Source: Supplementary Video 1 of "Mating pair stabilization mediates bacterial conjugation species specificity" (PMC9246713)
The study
The authors ask how outer membrane proteins of donor and recipient bacteria affect the transfer of IncF plasmids, starting with the Klebsiella pneumoniae resistance plasmid pKpQIL.

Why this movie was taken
To watch a reporter version of the plasmid, pKpGFP-D, by live microscopy. It carries sfGFP under a lac promoter and lacks finO, a conjugation inhibitor gene. Donors (GFP-DD) constitutively make LacI, which represses sfGFP, and carry no red label. Recipients express wild-type OmpK36 and constitutively express dTomato (red); they lack the added LacI, so green is designed to report a recipient that has acquired the plasmid. Washed overnight cultures were mixed 1:1 and spotted on a 2% agarose pad with M9 salts and 0.4% glucose at 37 °C. Single panel: red and green fluorescence over a grey transmitted-light-type image (mode not stated). One image every 10 min for 3.5 h; played at 2,400 times actual speed. No printed clock or scale bar seen in the frames supplied.

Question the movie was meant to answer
Does the reporter plasmid pass from donors to recipients on the pad, and if so, when and where?

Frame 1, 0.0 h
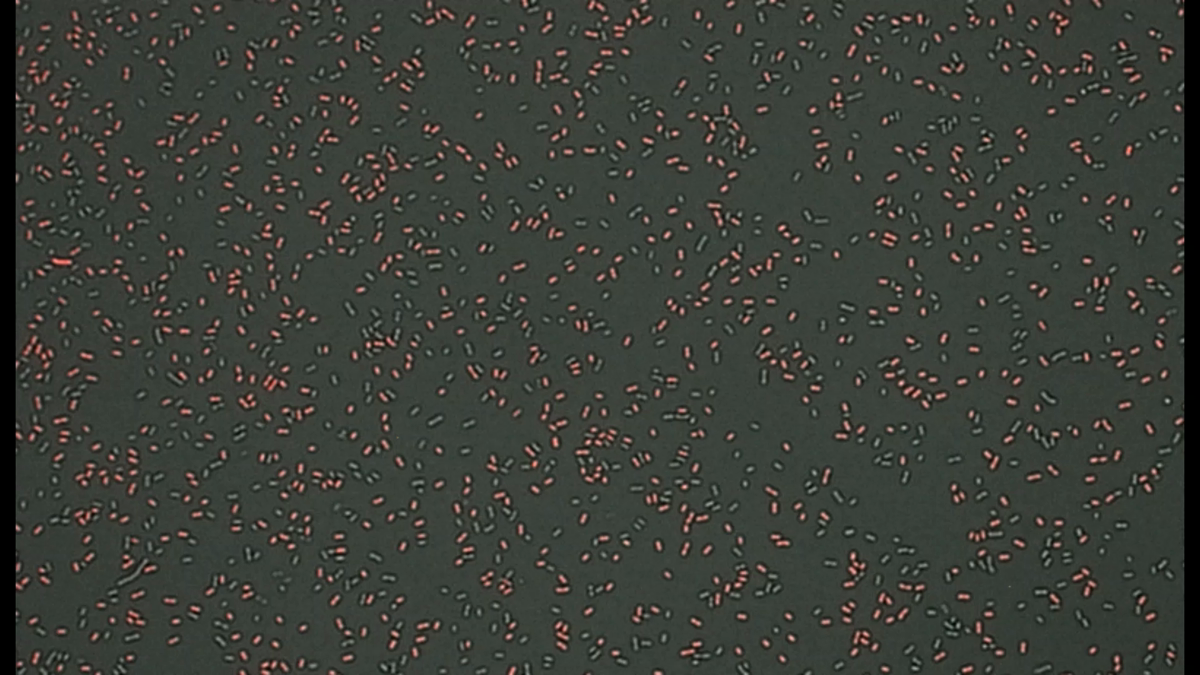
This is a mating population on agarose. Unlabelled donors carry pKpGFP-D, and dTomato-expressing recipients display the outer membrane porin OmpK36. In IncF systems generally, a donor pilus catches a recipient and retracts, and outer membrane proteins help lock the pair together. A relaxase then nicks the plasmid and one strand passes through a type IV secretion system, to be made double-stranded in the recipient. FinO normally helps antisense RNA silence the transfer genes, so deleting *finO* should leave many donors ready to mate. Donor LacI holds sfGFP off; a recipient lacks that repressor, so an incoming plasmid should light up once the gene is transcribed and translated and the protein matures. The reporter will therefore trail DNA entry.

At the start, the population is a sparse, intermixed monolayer of short rods, as expected for cells from overnight culture that have yet to resume growth. Many donors lie beside or touch recipients, while others sit several cell lengths from a partner, so opportunity for contact varies locally. No cell shows evident sfGFP: donor repression looks tight, and no recipient has detectably expressed the plasmid. Transfer too recent to have produced signal cannot be excluded. Touching alone does not show that a mating pair has formed.

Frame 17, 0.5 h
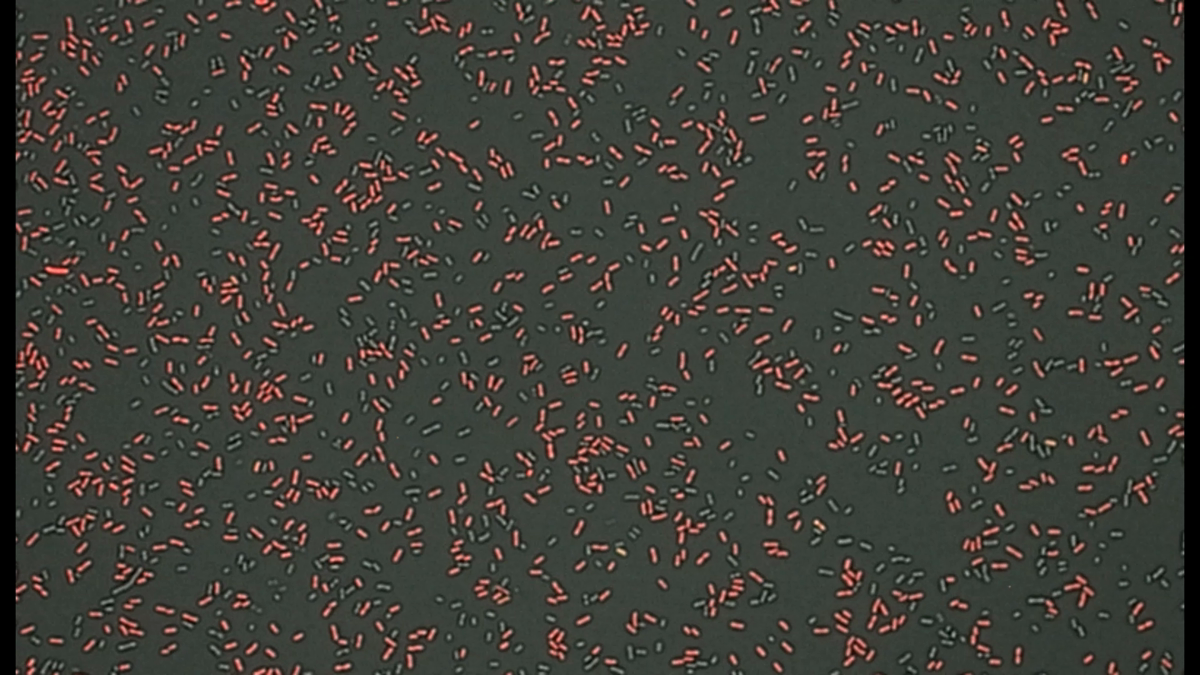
The first recipients have probably acquired and begun expressing pKpGFP-D. By 0.5 h, sfGFP overlaps dTomato in about seven scattered cells, nearly all touching or almost touching an unlabelled donor since the start, while the vast majority of recipients remain negative. Three of them are already faint by about 0.25 h. The earliest has weak dTomato for a recipient, but it clearly carried the label before its sfGFP rose, so it is a recipient and not a donor escaping LacI. In F-like systems, a plasmid of roughly 100 kb crosses in minutes, and second-strand synthesis, transcription and sfGFP maturation add more delay. DNA entry in these cells therefore probably occurred early on the pad, or even during mixing. Their wide spacing suggests independent matings rather than spread from one source.

Meanwhile, recipients leave lag: their median length rises by about half and their dTomato strengthens, showing active growth and protein synthesis, but they have not yet divided. Most donors scarcely lengthen, so they seem to resume growth more slowly, perhaps because of plasmid or LacI burden, although a strain difference is equally possible. Elongation also brings some neighbours into closer contact.

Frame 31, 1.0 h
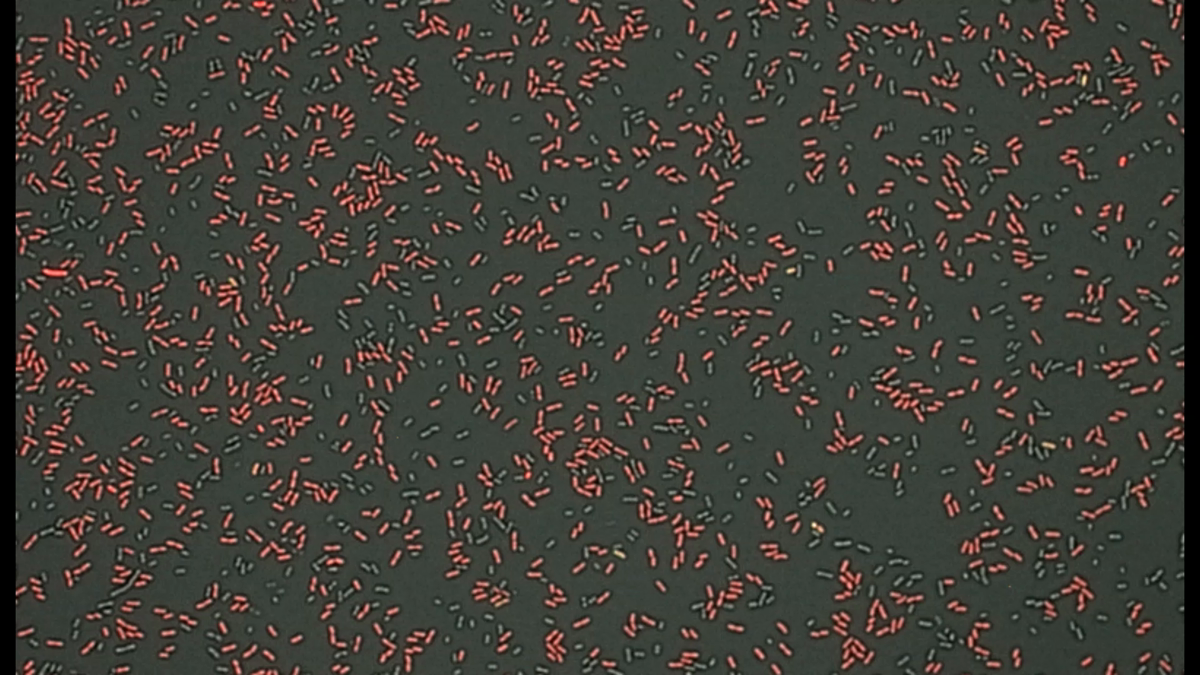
The early transconjugants are building up sfGFP. The 1.0 h frame repeats the image shown from about 0.75 h, so only one new time point separates it from 0.5 h. Across that step every cell positive at 0.5 h stays in place and brightens. This supports sustained synthesis from an established pKpGFP-D in a cytoplasm without LacI, and argues against a passing fluctuation. One recipient at the edge of a small cluster goes from barely detectable to clearly sfGFP-positive; the few others that now stand out were already faint at 0.5 h. Given the expression lag, their plasmids probably arrived well before they became visible.

Most recipients remain negative, although about two in five of them touch or nearly touch a donor, so contact alone is not enough. Perhaps few donors have active transfer machinery so soon after stationary phase, or few pairs have stabilised. Recipients beside positive cells mostly stay dark too, giving no clear sign of onward transfer, for which a new host must first make its own pili and secretion apparatus. Recipients lengthen a little further, but their number has not risen, so the gain in sfGFP reflects reporter expression in existing cells and not inheritance by daughters.

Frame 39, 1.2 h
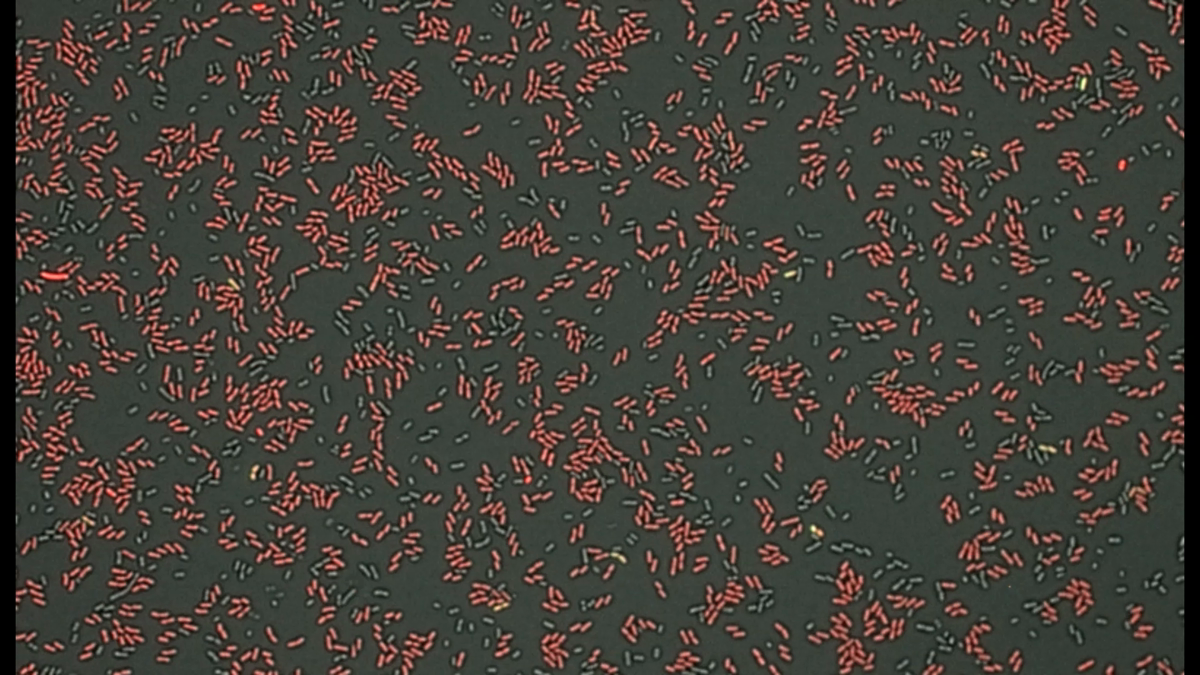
Transconjugants keep making sfGFP while about three more recipients cross the detection threshold. Established positives stay put and strengthen; in the brightest, sfGFP now rivals or outweighs dTomato in the merged signal. That fits continued expression from an unrepressed promoter, perhaps helped by plasmid copying. The new weak signals appear far from the early positives, so those cells probably took up pKpGFP-D from separate donors, earlier than their fluorescence suggests.

Meanwhile, many recipients have moved from elongation into division, and their number is about a quarter higher than at 1.0 h: long rods are replaced by end-to-end or side-by-side pairs, and clusters grow denser without much migration. A few positive spots now look like adjoining pairs, so some of the rising count may be inheritance by daughters. Donors lag far behind: most are almost the size they were at the start, and only about one in seven has clearly enlarged. The donor half of the population is thus mostly still not growing, which may limit how many can build transfer machinery.

Most recipients are still negative, including immediate neighbours of the brightest transconjugants, so local onward transfer remains unproven. Donors stay dark, so LacI repression still holds.

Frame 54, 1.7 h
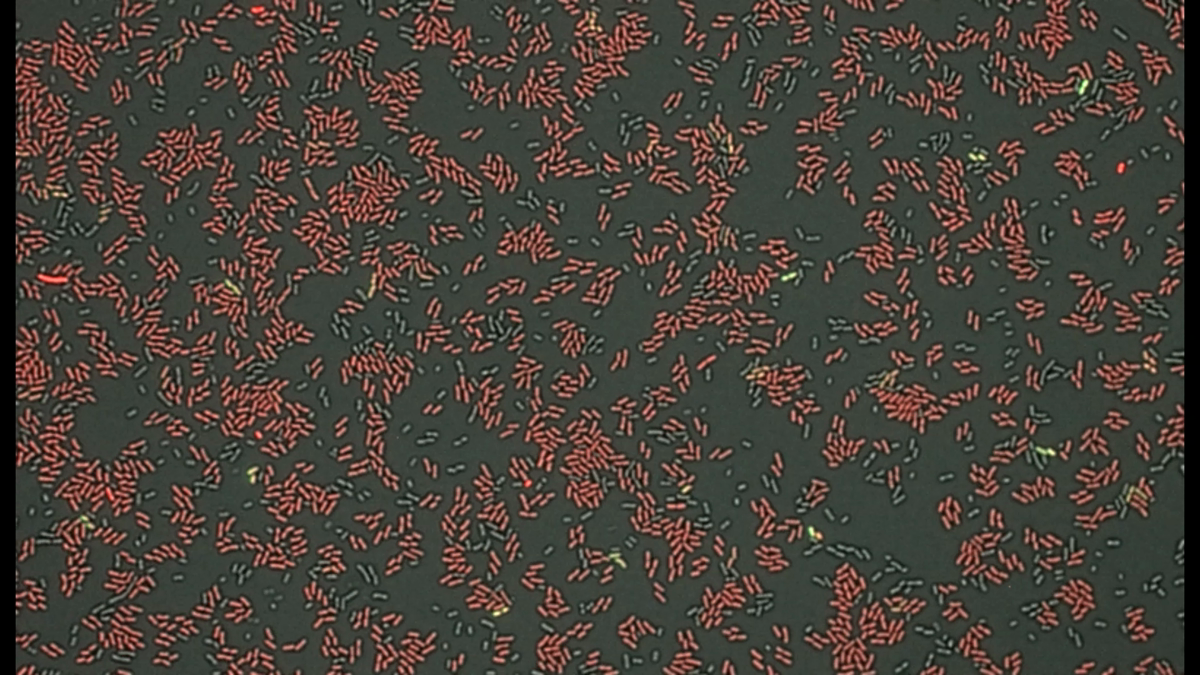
A second, broader wave of recipients is now expressing pKpGFP-D, and most of it probably reflects new matings with donors. Faint sfGFP appears at several separate sites by 1.5 h and at still more by 1.7 h, about fourteen in all. Over half of these newly lit recipients touch or nearly touch a donor, against about a third of negative ones, and the interiors of recipient-only clusters stay largely negative. That pattern fits transfer needing close donor contact, with DNA entry probably tens of minutes before detection. Only a minority of donors have lengthened or divided and their number has hardly changed, so the wave probably comes from a subset of active donors.

Growth adds to the count too: several early transconjugants have become adjoining sfGFP-positive pairs, as expected if both daughters inherit plasmid and reporter. In one group beside donors, two sisters from a recent division light up together and then divide, fitting entry into their mother or into both; a third, unrelated recipient beside them lights one image later.

Many recipients touching the brightest transconjugants remain negative. In transconjugants of the F plasmid, which also lacks FinO control, transfer proteins plateau 60–90 min after the plasmid becomes double-stranded (PMC9849209), so onward transfer would barely have had time to show.

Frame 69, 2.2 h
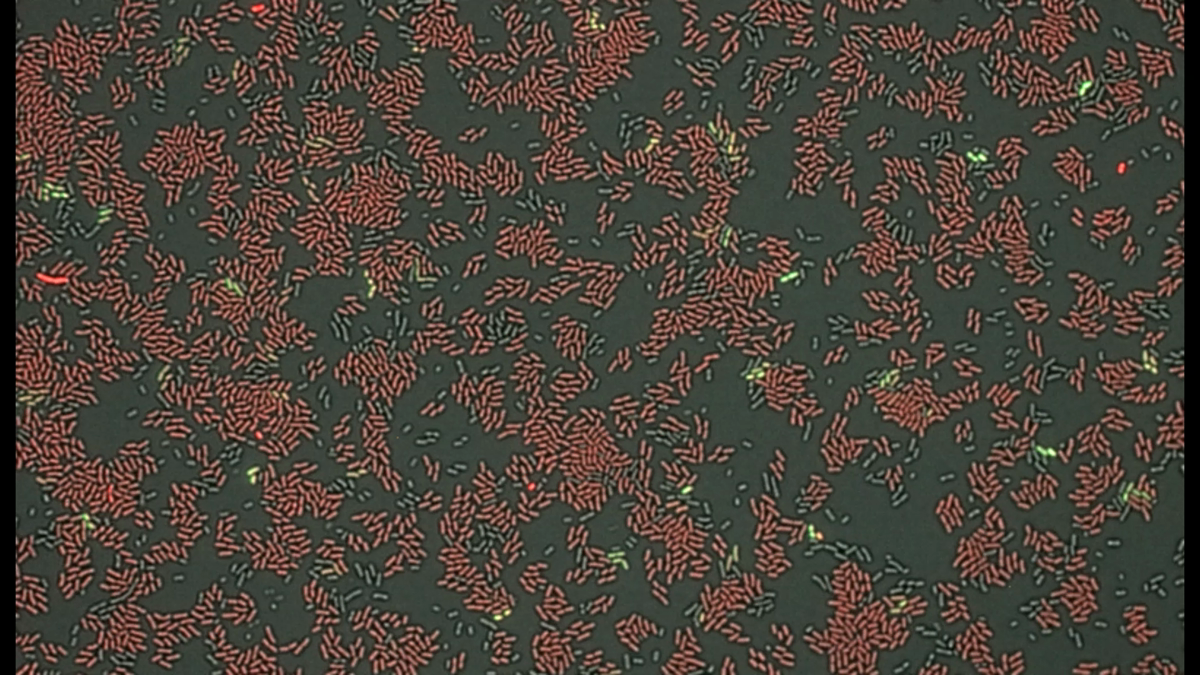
Transfer from donors probably produces its largest crop of visible transconjugants in this half hour, while the established ones multiply. sfGFP appears in about two dozen cells at new sites, more than in the previous half hour, and over half of these recipients touch or nearly touch a donor, about twice the share among negative recipients. This supports contact-dependent transfer begun earlier than detection. Recipients that were faint beside donor groups at 1.7 h become strongly sfGFP-positive, their sfGFP increasingly outweighing dTomato, as expected for accumulation after plasmid entry without LacI. Recipient-only cluster interiors stay largely negative.

Several positive patches have grown from one or two cells to small groups of side-by-side siblings, so inheritance contributes clearly. Recipients overall increase about 1.6-fold and press together into dense patches, whereas many isolated donors stay short and scarcely grow. dTomato also looks weaker in most recipients, perhaps diluted by rapid growth, though imaging changes could contribute.

Many recipients flanking the longest-established transconjugants remain negative, so expanding groups still do not demonstrate onward transfer.

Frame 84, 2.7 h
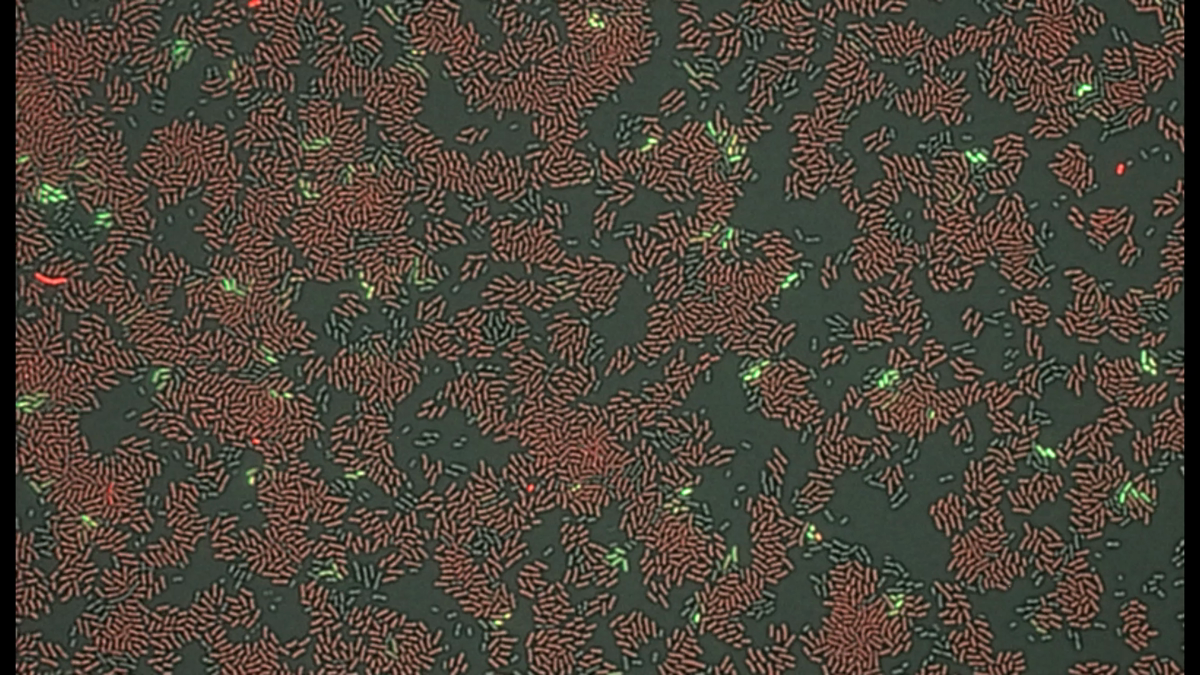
Existing transconjugant lineages account for most of the gain in sfGFP over this half hour, with fewer new sites than in the earlier wave. Transconjugants faint at 2.2 h strengthen beside donors and along mixed borders, and sfGFP increasingly masks dTomato as expression from pKpGFP-D accumulates. Most groups add only none to two cells: one bright patch beside donors, already six or seven cells at 2.2 h, gains about one, so its growing prominence is mainly accumulated reporter. A few weak new positives appear, mostly touching donors. Some lie beside two of the earliest lineages, which have now had long enough to become donors, but an original donor also sits at each place, so either could be the source.

Lineages differ: several small transconjugant groups scarcely enlarge while recipients overall increase about 1.4-fold, perhaps because plasmid and reporter expression burden them or because they left lag late. In one early pair, one sister starts to lose sfGFP while the other stays bright, perhaps through damage or reduced expression.

Recipients fill gaps and merge into near-continuous sheets, yet most stay negative. Clonal growth probably puts recipients mainly against their own sisters, limiting donor access. Many isolated donors still do not divide, although grouped donors do.

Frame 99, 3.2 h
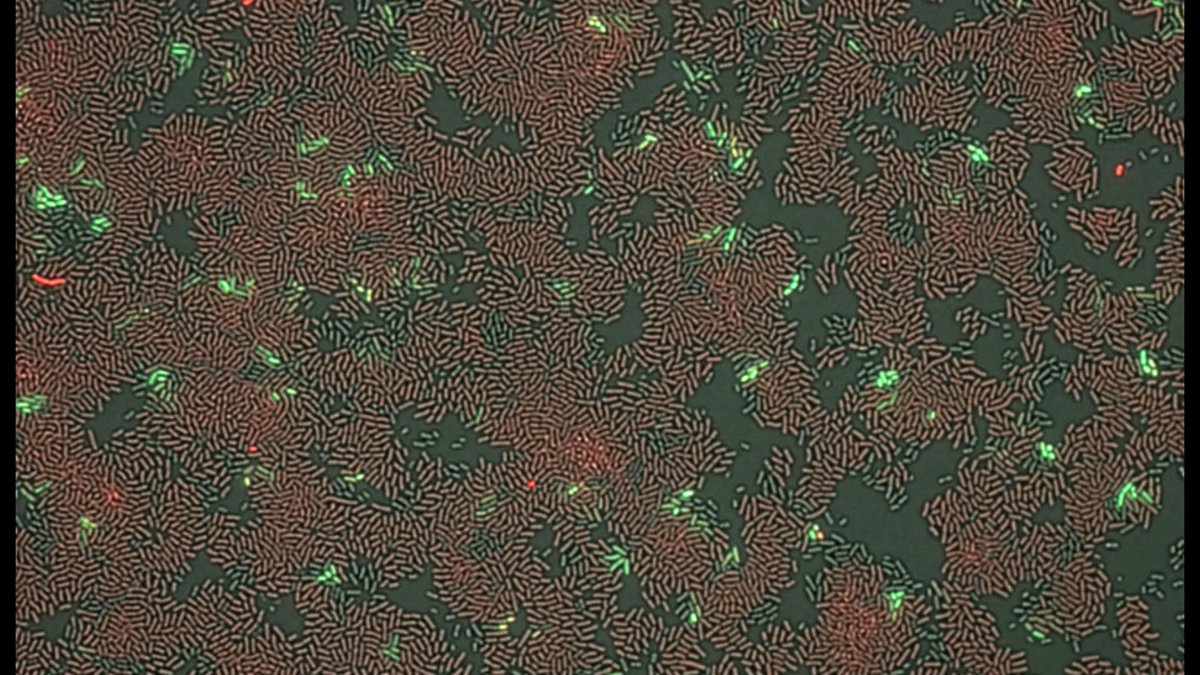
Transconjugants are still gaining sfGFP and cells, and delayed expression in weak cells adds to the count. By 3.2 h, faint cells inside recipient patches and at donor borders have brightened clearly. Along one dense recipient patch bordered by a wedge of donors, four weak cells become six bright ones in an arc. Single divisions explain that rise, and the founders lit up next to those donors. A further faint pair then appears just inside the patch; a nearby donor or onward transfer could explain it, although the arc itself became positive only recently and may not have had time to donate. Weak positives also appear at other mixed borders, again mostly in recipients touching or nearly touching donors.

Recipients close most remaining gaps, and some patch centres turn hazy with overlapping dTomato, probably as crowded cells buckle into a second layer. A few intensely dTomato-positive recipients, one filamentous, neither grow nor divide, while dividing neighbours dim further, which fits dilution by growth.

Most recipients remain negative, even beside bright lineages, so any onward transfer is limited or not yet visible.

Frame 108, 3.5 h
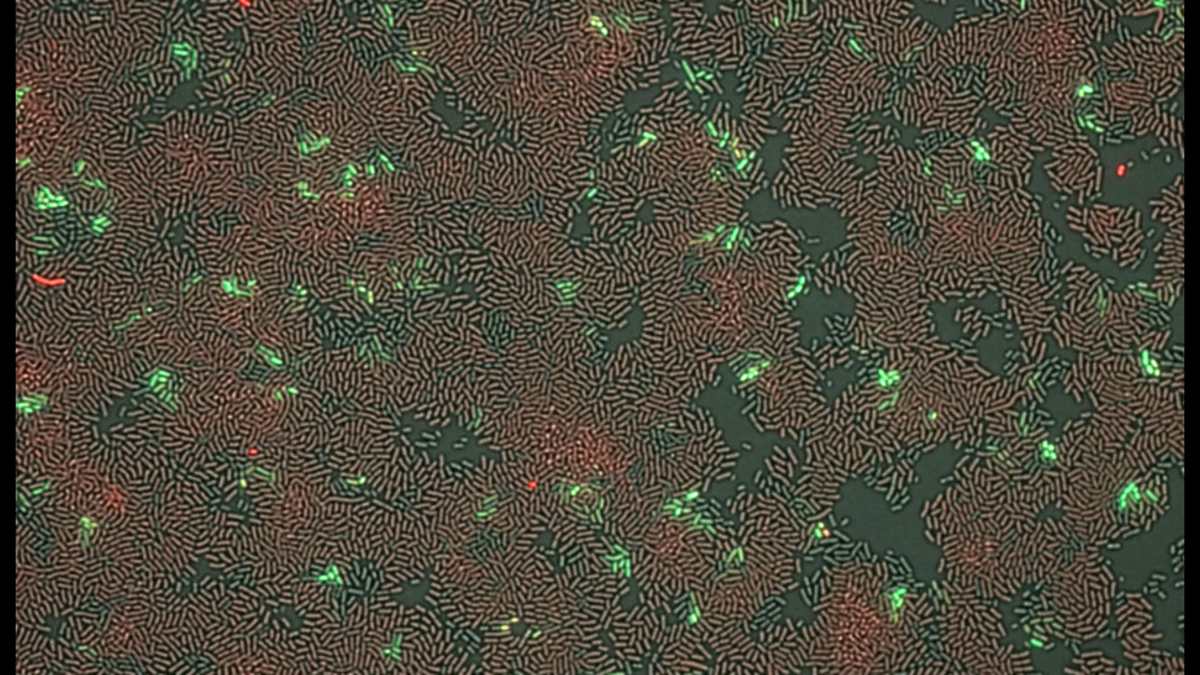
New sfGFP-positive recipients are still appearing at the end, so pKpGFP-D was entering cells until at least shortly before this interval. About a dozen weak positives emerge, mostly around donor pockets and along mixed borders, including a few beside a remaining gap. Others surface a short distance from bright transconjugant groups, and more cells around one crowded recipient patch cross threshold. The latter could reflect onward transfer, but nearby donors, siblings and delayed expression explain them equally well.

The brightest groups add few cells. The earliest seven founders have each given only about two to five cells, roughly threefold overall, while the recipient population has grown at least fivefold and narrows the last gaps. Strong sfGFP production or plasmid carriage may slow these lineages, but crowding could too.

Overall, the reporter supports transfer at many independent sites, visible from about 0.5 h and rising most broadly from about 1.5 h, mainly where recipients meet donors. Only about 6% of dTomato-labelled or sfGFP-positive cells are clearly positive at the end. Clonal growth probably shields many recipients from donors, but many that touched donors from the start also stayed negative, so few donors or few pairs were competent. Donors stay dark throughout.

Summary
Donors carry pKpGFP-D silently because their LacI represses sfGFP. When a donor mates with an OmpK36-expressing, dTomato-labelled recipient, the plasmid enters a cytoplasm without that repressor, and sfGFP appears after a lag for expression and maturation. At 0.0 h, short rods of both types lie intermixed about 1:1 and no cell is evidently positive. By 0.5 h about seven scattered recipients, nearly all at a donor's side, express sfGFP, and they brighten in place through 1.0 h while recipients leave lag and elongate. From about 1.2 h recipients divide widely, whereas most donors scarcely grow. A broader wave of transconjugants emerges from 1.5 to 2.2 h, mostly beside donors or along mixed borders. By 2.2–2.7 h, accumulating sfGFP masks dTomato, and inheritance turns single positives into small sibling groups. Weak new positives still appear up to 3.5 h. Recipients meanwhile merge into near-continuous, partly stacked sheets. Only about 6% of recipient-derived cells are clearly positive at the end, probably because few donors or pairs are competent and because clonal growth surrounds many recipients with sisters.

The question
The movie answers whether transfer occurs fairly clearly, but when and where only partly. Frames from 0.5 to 1.0 h show sfGFP arising in individual cells that carried dTomato beforehand, and 1.7 h shows many independent sites. Newly positive recipients touch or nearly touch donors about twice as often as negative ones do. Donors show no evident sfGFP, which supports repression and makes donor escape an unlikely general explanation. The times are latest limits, since DNA entry precedes fluorescence, and early entry may predate the pad. The file also holds only sixteen distinct images; at the stated ten-minute spacing these span about 2.5 h, so the order is secure but the hours quoted may be too long by up to two-fifths. Frames at 2.7 and 3.5 h mix new matings, inheritance and perhaps onward transfer. Masked dTomato weakens the identification of late positives, and no transfer-deficient control is shown.

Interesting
1. The seven earliest transconjugants yield only about two to five cells each by 3.5 h, roughly threefold overall, while recipients as a whole multiply at least fivefold. Plasmid carriage or strong sfGFP production may slow growth, although crowding or late exit from lag could contribute. Confidence is moderate. Lineage tracking, with a weaker reporter or sfGFP alone, would separate these causes.

2. Recipients touching long-established transconjugants often stay negative, although the plasmid lacks *finO*. In F, which also lacks FinO control, transfer proteins plateau only 60–90 min after the plasmid becomes double-stranded (PMC9849209), and reporter lag follows, so onward spread could show only late. New positives beside two early lineages from about 2.5 h fit that delay, but an original donor lies at each site. Confidence is moderate that onward spread is limited, low on cause. Mixing purified transconjugants with fresh, differently labelled recipients, alongside a plasmid unable to transfer onward, would test this.

3. Most donors hardly grow: by 1.2 h only about one in seven has clearly enlarged, although recipients have nearly doubled in size before dividing. Some grouped donors do grow later. Donors may differ in lag, viability or plasmid and LacI burden, and few active donors could explain why so many touching recipients stay negative. Confidence is high in the pattern, low on cause. Donors imaged alone, with and without plasmid or LacI, plus a viability stain, would help.

